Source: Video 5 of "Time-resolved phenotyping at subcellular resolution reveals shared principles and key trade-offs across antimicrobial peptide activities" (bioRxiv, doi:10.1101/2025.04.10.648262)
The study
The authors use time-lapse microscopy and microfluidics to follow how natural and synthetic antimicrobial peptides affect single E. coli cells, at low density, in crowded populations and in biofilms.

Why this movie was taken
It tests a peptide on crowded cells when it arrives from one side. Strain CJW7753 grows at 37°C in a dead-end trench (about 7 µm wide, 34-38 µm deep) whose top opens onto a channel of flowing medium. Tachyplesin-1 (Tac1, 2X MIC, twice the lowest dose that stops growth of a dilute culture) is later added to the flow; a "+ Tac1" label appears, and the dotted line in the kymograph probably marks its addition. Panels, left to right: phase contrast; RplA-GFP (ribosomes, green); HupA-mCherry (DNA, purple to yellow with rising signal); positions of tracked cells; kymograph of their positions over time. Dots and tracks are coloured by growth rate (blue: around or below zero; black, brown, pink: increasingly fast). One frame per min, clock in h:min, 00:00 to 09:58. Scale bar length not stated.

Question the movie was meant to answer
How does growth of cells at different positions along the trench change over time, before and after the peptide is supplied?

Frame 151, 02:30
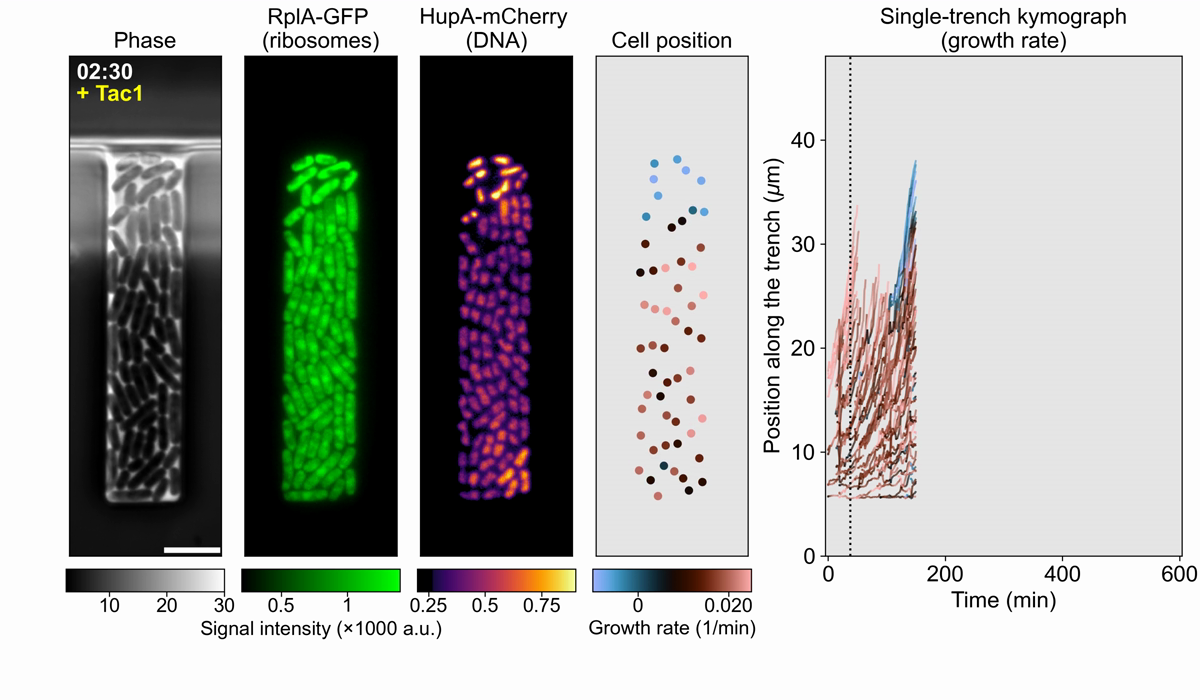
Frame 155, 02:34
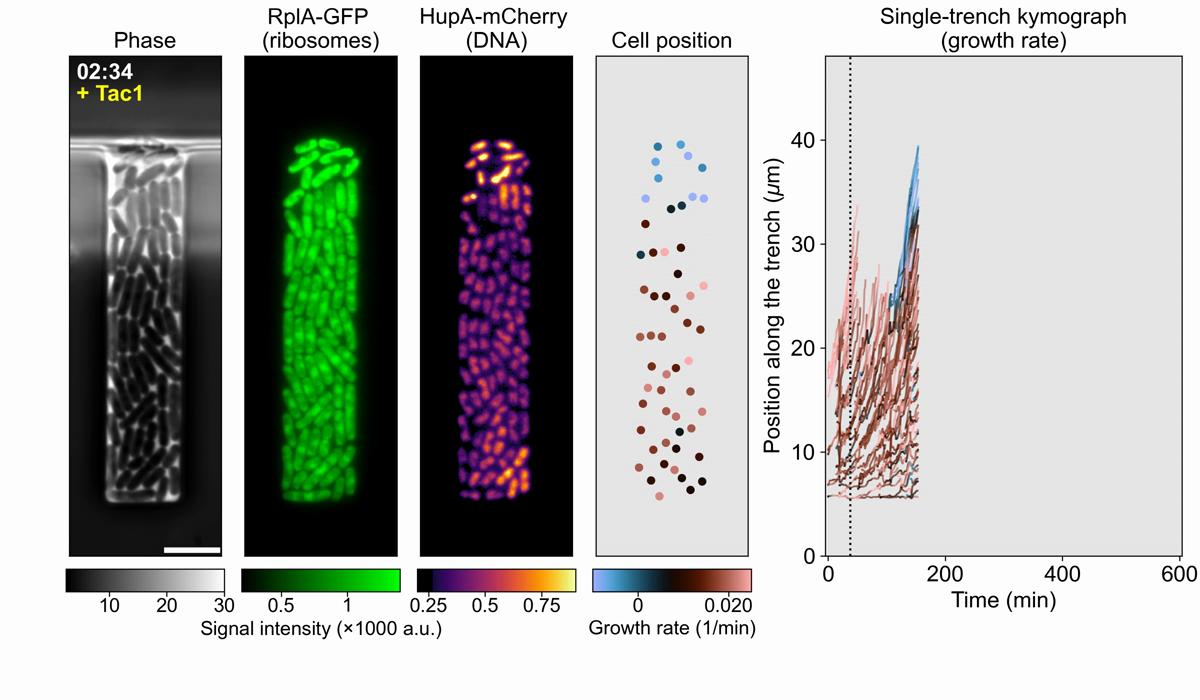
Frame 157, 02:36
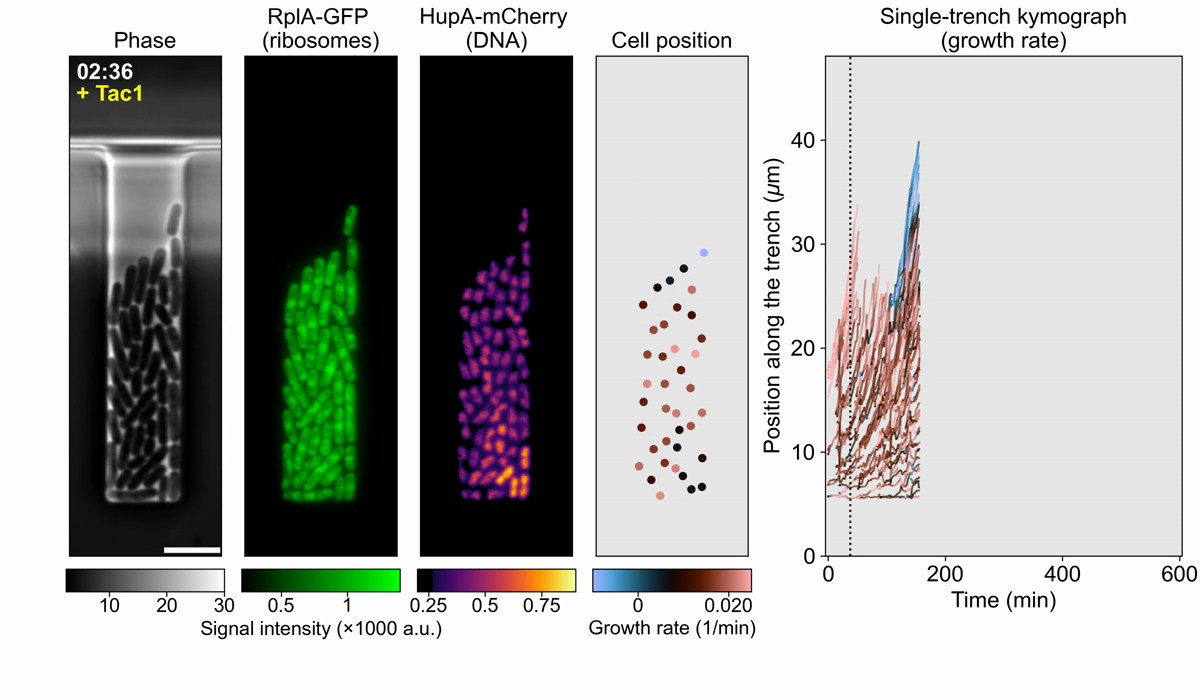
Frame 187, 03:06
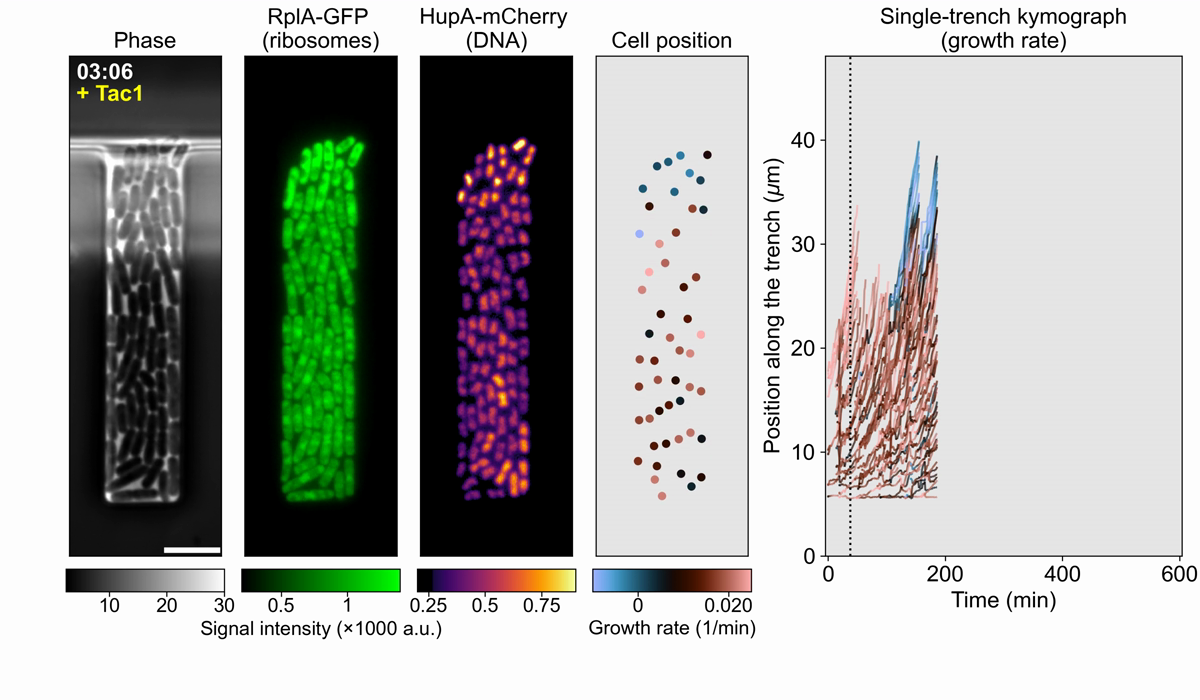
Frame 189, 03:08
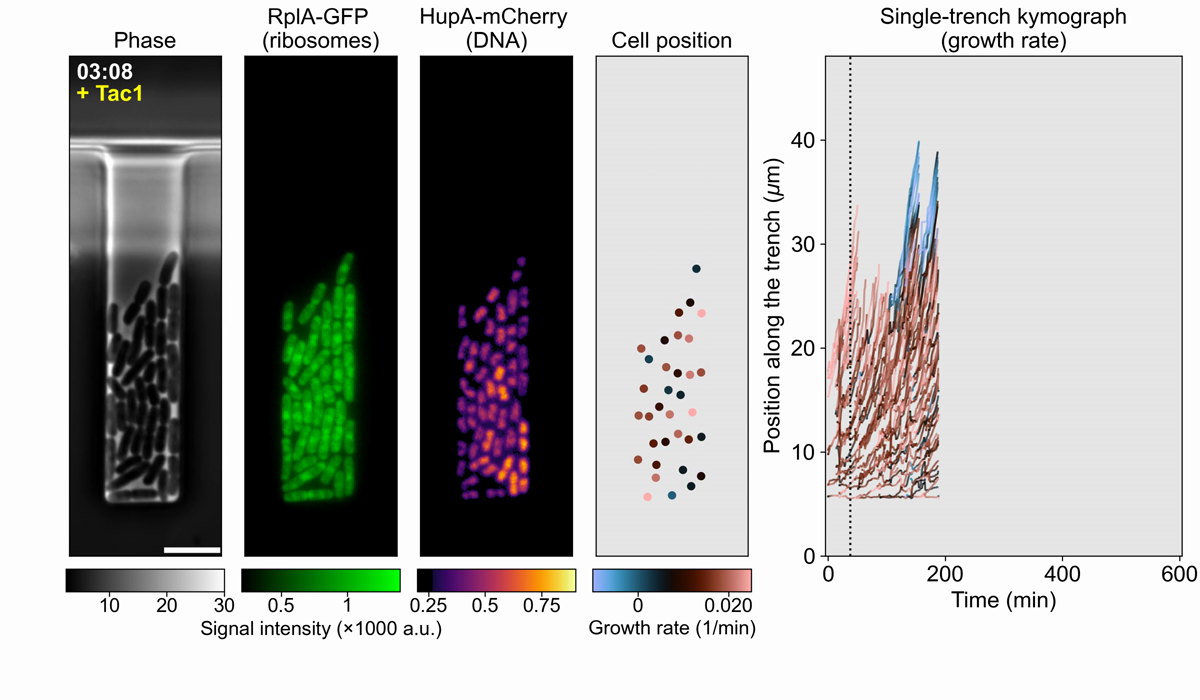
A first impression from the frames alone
The population runs a grow-arrest-extrude-shed cycle whose period lengthens in steps while the post-shedding column gets shorter. Arrested caps are shed at 02:36, 03:08, 04:03, 05:01, 06:53 and 08:42, giving intervals of about 32, 55, 58, 112 and 109 min. The column left behind tends to shorten: roughly 29 and 28 µm after the first two losses (tip of the slanted front), about 24 and 22 µm after the third and fourth, and only a short packed reservoir beneath a displaced raft after the fifth. This resembles a relaxation oscillator: exponential growth loads the column, flow discharges it, and deeper fractures lengthen refilling. Refilling from a shorter column may explain much of the slowing, but slower deep growth or stronger caps could also contribute. A persistent cycle of this kind would let a population survive above-MIC peptide with no resistant cell.

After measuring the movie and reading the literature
Peptide-treated bacterial column breaks off in growing blocks
In one trench of E. coli under an antimicrobial peptide, the column grew to the opening and broke off six times; each break left a shorter column, about a third of the tracked cells lost were still growing, and most of the longer refilling follows from the shorter starting length.

Three tests that a general claim needs cannot be run: other Tac1 trenches, a matched long untreated trench, and altered flow. What follows concerns one trench and six breaks.

The column of E. coli met Tac1 from its open end. The first reader saw repeated growth and loss, with longer intervals and shorter columns. The pixels confirm this. Cell area climbs to 220-243 µm² and falls at 02:36, 03:08, 04:03, 05:01, 06:53 and 08:42, leaving 167, 145, 129, 111, 98 and 96 µm². The trend survives threshold changes, and phase contrast finds all six losses.

Two corrections matter. The lost block is mostly arrested cells but not only: 40 of 111 lost tracked cells were still growing, from 2 of 18 at 05:01 to 8 of 17 at 03:08. And the column also shed eight smaller pieces before or at the onset of arrest, one of them before Tac1 addition. Large breaks replaced small losses after arrest appeared; that the peptide caused the change is inference.

Refilling explains much of the timing. With the rate taken from the other intervals, predicted times to near-full are 24.5, 36.8, 47.9, 58.8 and 73.4 min, against 21, 37, 51, 80 and 74. Four agree; the fourth is missed by 21 min. Longer waiting near full adds 21-24 min to the last two intervals. Deep growth shows no steady fall, but arrest reaches deeper. The last two cycles are alike, so the period may be settling.

Why the column breaks is untested. Overhang in the channel ranks with area lost, but not convincingly once the shared time trend is removed (p=0.51). The peristaltic pump and unseen neighbours leave an external trigger open.

Elsewhere, none of twelve LL-37 and CecA trenches showed repeated large breaks, by a measure that misses losses of about 30 µm². One CecA trench lost unpermeabilised top cells just after its cap left, and one of two LL-37 trenches in Video 9 lost a block once. Absence is therefore not clean.

The preprint already describes 'a cyclical process', and Fig. 5C plots this trench to about 410 min. The nearest outside paper opened, a biofilm model, reports that stronger cohesion gives more destructive losses and longer regrowth. Survival by sequestration is the authors' argument, with earlier LL-37 work. What is left is a quantified single-trench case, worth counting in the authors' 23 Tac1 trenches.

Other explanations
1. Peptide reaches deeper each cycle, weakening the column lower down (about 40%, compatible with the above). For: arrest front 27.0, 27.3, 24.2, 20.7, 19.3, 21.9 µm; growth at 12-18 µm early in a cycle falls from ~18 to 4-9 ×10⁻³/min; Fig. 5D shows the front deepening over 23 trenches. Against: breaks reach below the front into growing cells; shorter residuals alone expose deeper cells.
2. General slowing of deep growth sets the period (about 10% as main cause). For: slower regrowth in the fourth interval (0.009/min). Against: mean growth below 10 µm is 13.7, 14.9, 14.3, 12.3, 11.7, 15.3 ×10⁻³/min, no steady fall.
3. Flow or pump pulse, bubble or debris triggers breaks (about 20%). The pump is peristaltic. Against: breaks come only when the trench is nearly full; losses in neighbouring trenches of Videos 7-8 are not simultaneous. Neighbours of the Tac1 trench are not shown.
4. Ordinary shedding of a growing column (about 15% as the whole explanation). Columns with unarrested tops shed too, in smaller and more frequent pieces; only one such loss precedes Tac1 addition.
5. Imaging or splicing artefact (<2%): phase and GFP agree, no frozen frames.

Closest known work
PMC13420454 (source preprint, opened): same cycle, stated and plotted; no timing or break-depth analysis found.
PMC13669389 (opened; nearest outside paper): agent model of P. aeruginosa biofilm under flow. Cycles of growth and large loss hold a quasi-steady state; stronger cohesion makes events 'less periodic but more destructive', 'requiring longer regrowth time'. Differs: matrix cohesion, no peptide, mostly simulation.
PMC12844980 (opened): S. aureus growth, sudden loss, regrowth under shear; no killed cap.
PMC6298785 (opened): dying E. coli absorb LL-37 and spare others; no column mechanics in the passages read.
PMC12467774 and PMC5736615 (abstract openings only): reviews community survival of peptides; thanatin agglutinates bacteria.
Self-driven jamming of microbes in chambers is a lead from memory, not retrieved.
Left as new: a quantified Tac1 case, one trench and six breaks, with 40 of 111 lost tracked cells growing.

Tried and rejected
First colour-bar reading sampled outside the bar; its growth values were discarded and re-decoded. Tip height rejected as residual length, because single stuck cells hold it at ~31-34 µm. The horizontal-plane estimate of growing cells lost (34-56%) replaced by pixel matching (36%). Overhang as driver of loss size: not supported after detrending (r=0.34, p=0.51). Steady slowing of deep growth: not found. 'All 12 LL-37/CecA trenches stayed full': withdrawn after viewing Video 8 trench 4. Frozen frames, mask threshold and channel brightness: checked, not the cause.

